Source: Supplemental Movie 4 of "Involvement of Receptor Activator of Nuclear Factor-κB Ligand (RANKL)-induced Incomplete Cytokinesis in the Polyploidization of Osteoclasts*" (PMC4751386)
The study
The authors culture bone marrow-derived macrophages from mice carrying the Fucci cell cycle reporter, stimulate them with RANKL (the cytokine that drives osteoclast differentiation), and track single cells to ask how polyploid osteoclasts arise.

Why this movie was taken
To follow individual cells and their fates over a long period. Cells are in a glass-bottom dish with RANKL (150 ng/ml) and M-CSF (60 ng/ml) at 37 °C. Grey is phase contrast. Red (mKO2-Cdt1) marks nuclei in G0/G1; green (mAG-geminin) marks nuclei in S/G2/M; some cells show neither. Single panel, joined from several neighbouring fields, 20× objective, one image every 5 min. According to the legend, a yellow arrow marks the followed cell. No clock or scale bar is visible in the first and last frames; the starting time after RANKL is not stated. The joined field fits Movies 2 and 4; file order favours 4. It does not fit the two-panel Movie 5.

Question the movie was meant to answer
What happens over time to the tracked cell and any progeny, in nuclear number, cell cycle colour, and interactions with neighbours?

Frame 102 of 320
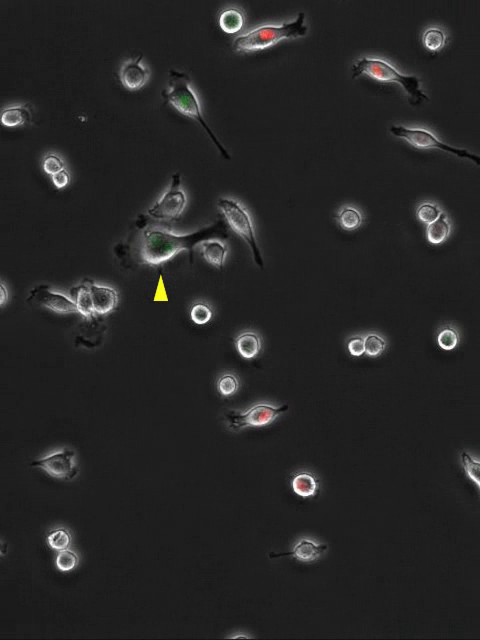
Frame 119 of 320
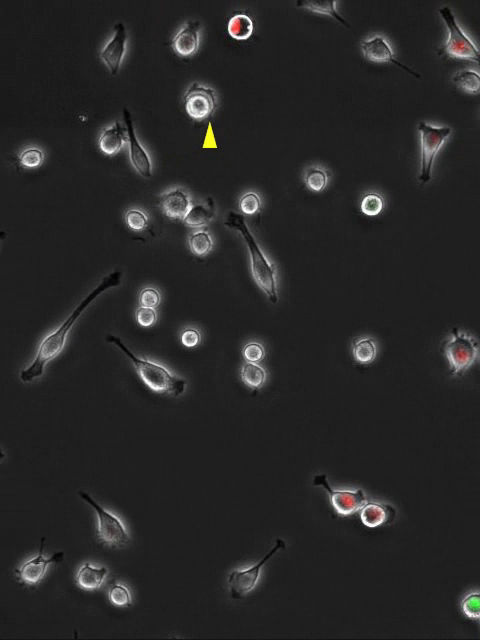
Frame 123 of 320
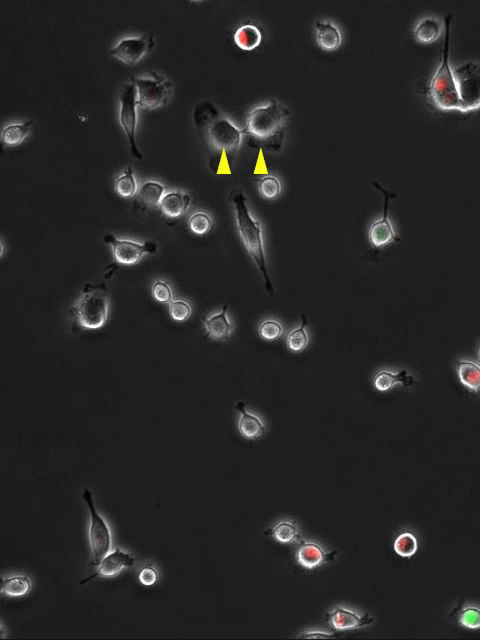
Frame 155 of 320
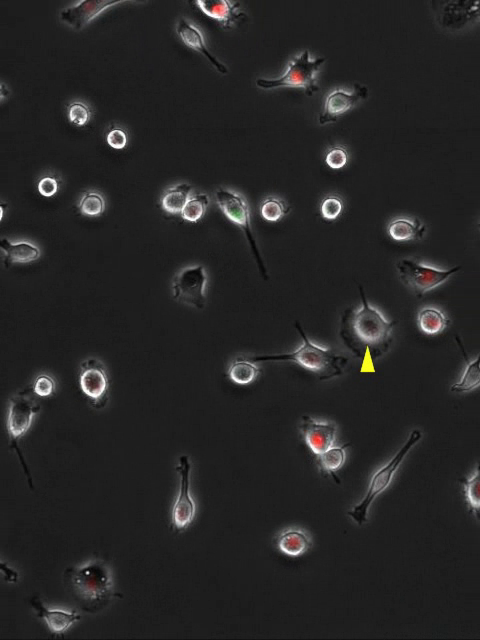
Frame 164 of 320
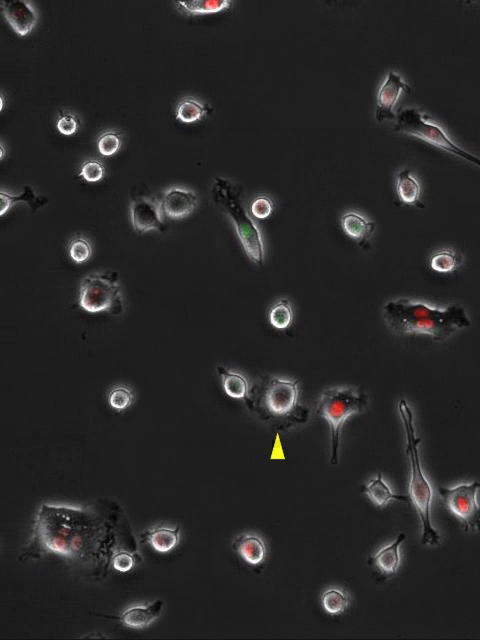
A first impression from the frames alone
A binucleate precursor divides into two cells, and the followed daughter is probably binucleate again. Seen: two geminin-positive nuclei brighten together in one cytoplasm, the cell rounds, geminin drops, and two spread cells result. The marked daughter later carries an elongated, often two-peaked Cdt1 signal with no visible fusion in between. Inference: a binucleate state can pass through a complete division, perhaps on two parallel spindles, instead of collapsing into single nuclei with doubled DNA. A multinucleated state under RANKL would then be a lineage trait that can multiply by division as well as grow by fusion. Still open: chromosomes are unlabelled and one lobed nucleus could look alike.

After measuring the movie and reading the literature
Two-nucleus cell divides; daughter's nucleus looks double
In one movie, a two-nucleus osteoclast precursor divides into two cells, and the one daughter that could be followed, which the paper describes as having one nucleus, repeatedly shows a two-lobed nuclear signal; the movie cannot tell two touching nuclei from one lobed nucleus.

The deciding tests cannot be run here: no chromosome, spindle, envelope or DNA label exists, and the sister daughter was lost. What follows concerns one division and one of its two daughters.

Osteoclast precursors under RANKL sometimes fail cytokinesis and become binucleate. What happens when such a cell divides again and finishes?

The event is real. Two separate geminin-positive nuclei share one cytoplasm at frames 97-114, with valleys of 0.44-0.88 between them where resolved. The cell rounds at 115-117, geminin disappears by 118, and two cells spread and pull apart on a bridge. The paper reports this: the cell is Fig. 5B, and the legend says it completed cytokinesis.

The daughter is less settled. The text calls such cells mononucleated and the schemes draw one large 4C nucleus. Yet between frames 216 and 282 its Cdt1 signal has twice the median area of its neighbours, is elongated in 79% of frames against 9%, and is clearly two-peaked in 41% against 2.6%. The double shape returns in several stretches from frame 172, persists after fusion, and is visible in the published panels.

Several measurements count against reading this as two nuclei. Over all scored frames, about 83 of 120 show no clear valley. Among other red objects of similar size, 47% also show one. The daughter's lobes never separate (valley at most 0.27), although the mother's nuclei did. In Movie 1 a binucleate cell enters a second mitosis, fails to divide, and ends with two nuclei, not four, as one joint mitosis predicts. Binucleate p53-normal mouse fibroblasts usually divide bipolarly by clustering centrosomes.

Nor can two nuclei be excluded. A known binucleate in Movie 1 gives the same red numbers: valley 0-0.23, above 0.1 in 3 of 12 frames. Simulated touching discs and a notched single body overlap. Against a single bilobed nucleus, Movie 1's 4C nuclei are mostly compact.

I favour one common spindle and a bilobed 4C nucleus (about 0.55); two nuclei by any route is about 0.3. That multinucleation multiplies through division is not supported: 1 daughter, ambiguous, and 0 of 3 other movies show it; Movie 3, the only other completed division of this kind, stops before its daughters can be scored. What remains as new is narrow: the one cell the paper shows as a mononucleated polyploid fusion partner does not have a plainly single nucleus. Chromosome and envelope labels in such daughters would decide it.

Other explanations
1) Two nuclei via two parallel spindles (the first reader's reading): about 0.17. For: total area about 2x neighbours; a genuine binucleate in early G1 of movie 1 (frames 118-151, n=12 frames, later confirmed by its separate green pair) gives the same red numbers: valley 0-0.23 with 3 of 12 above 0.1, aspect ratio 1.25-1.95, area mostly 185-271 px. So lack of a gap does not exclude two nuclei. Against: no spindle or chromosome label; lobes never seen apart; movie 1 outcome.
2) A plain single 4C nucleus as the paper draws, notch from blur, chroma compression or phase halo: about 0.07. For: 83 of 120 frames have no clear valley. Against: aspect ratio >1.5 in 79% of frames 216-282 and the double shape in Fig. 5B itself; a simulated ellipse gives 0; a round mononucleate G2 nucleus in movie 1 gives aspect ratio 1.03-1.17, valley 0-0.11.
3) Overlooked fusion, or re-fusion with the sister: about 0.06. Against: cells drift apart and no merger is visible, but not every frame was inspected and close contacts occur (138, 146-148, 157, 164-165).
Simulation cannot choose: touching discs 10, 12, 13 px apart give 0.04, 0.18, 0.36; spheres 10-12 px apart 0.14-0.47; a lobed body gives 0.15 with a narrow waist and 0.05 with a broad one.

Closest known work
Nearest: PMC4751386 (source, opened): same cell and same completed division; differs in calling and drawing the daughter mononucleate. PMC3208627 (opened, passages only): induced binucleate p53-normal mouse and human cells mostly divide bipolarly by centrosome clustering; differs in cell type and inducer, and the passages read do not give daughter nuclear number. Abstract openings only, not opened: PMC7938889 (osteoclast fission into osteomorphs, a different process), PMC8016882 (monocyte progenitors form giant cells), PMC2669054 (acytokinetic division in sarcoma cells), PMC11090133 (binucleate hepatocytes by late cytokinetic regression). Left as new: only the double nuclear shape of one daughter that the paper labels mononucleated. Seven searches found no report of a RANKL-treated binucleate precursor giving binucleate daughters, but they cover open-access titles and abstracts only.

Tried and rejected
Long-axis valley test: finds the mother's two nuclei (0.44-0.88 where resolved) but scores the known movie 1 binucleate in G1 at only 0-0.23, so it cannot exclude two nuclei; and similar-sized red objects score >0.1 in 47%, so it cannot prove them either. Area as ploidy: confounded by flattening (about 125-296 px in the same cell). Integrated Cdt1 as DNA: not used, since it rises through G1. Simulation: inconclusive. Sister: followed only to about frame 149 at the left edge, before clear Cdt1, so unscored; a red double-looking cell at lower left (frame 156, x 97, y 355) is a different cell, present beside the sister at 140-149. Hours from frame number: figure times do not fit a uniform 5 min per frame (frame 117 about 41.8 h, fusion near frame 287 at 63.0 h, about 7.5 min per frame on average; inference), so frames are quoted. No duplicated frames at the threshold used. Tests that could not be run: spindle or chromosome count, nuclear envelope, DNA per nucleus (no label); nuclear number in the movie 3 daughters (movie ends).

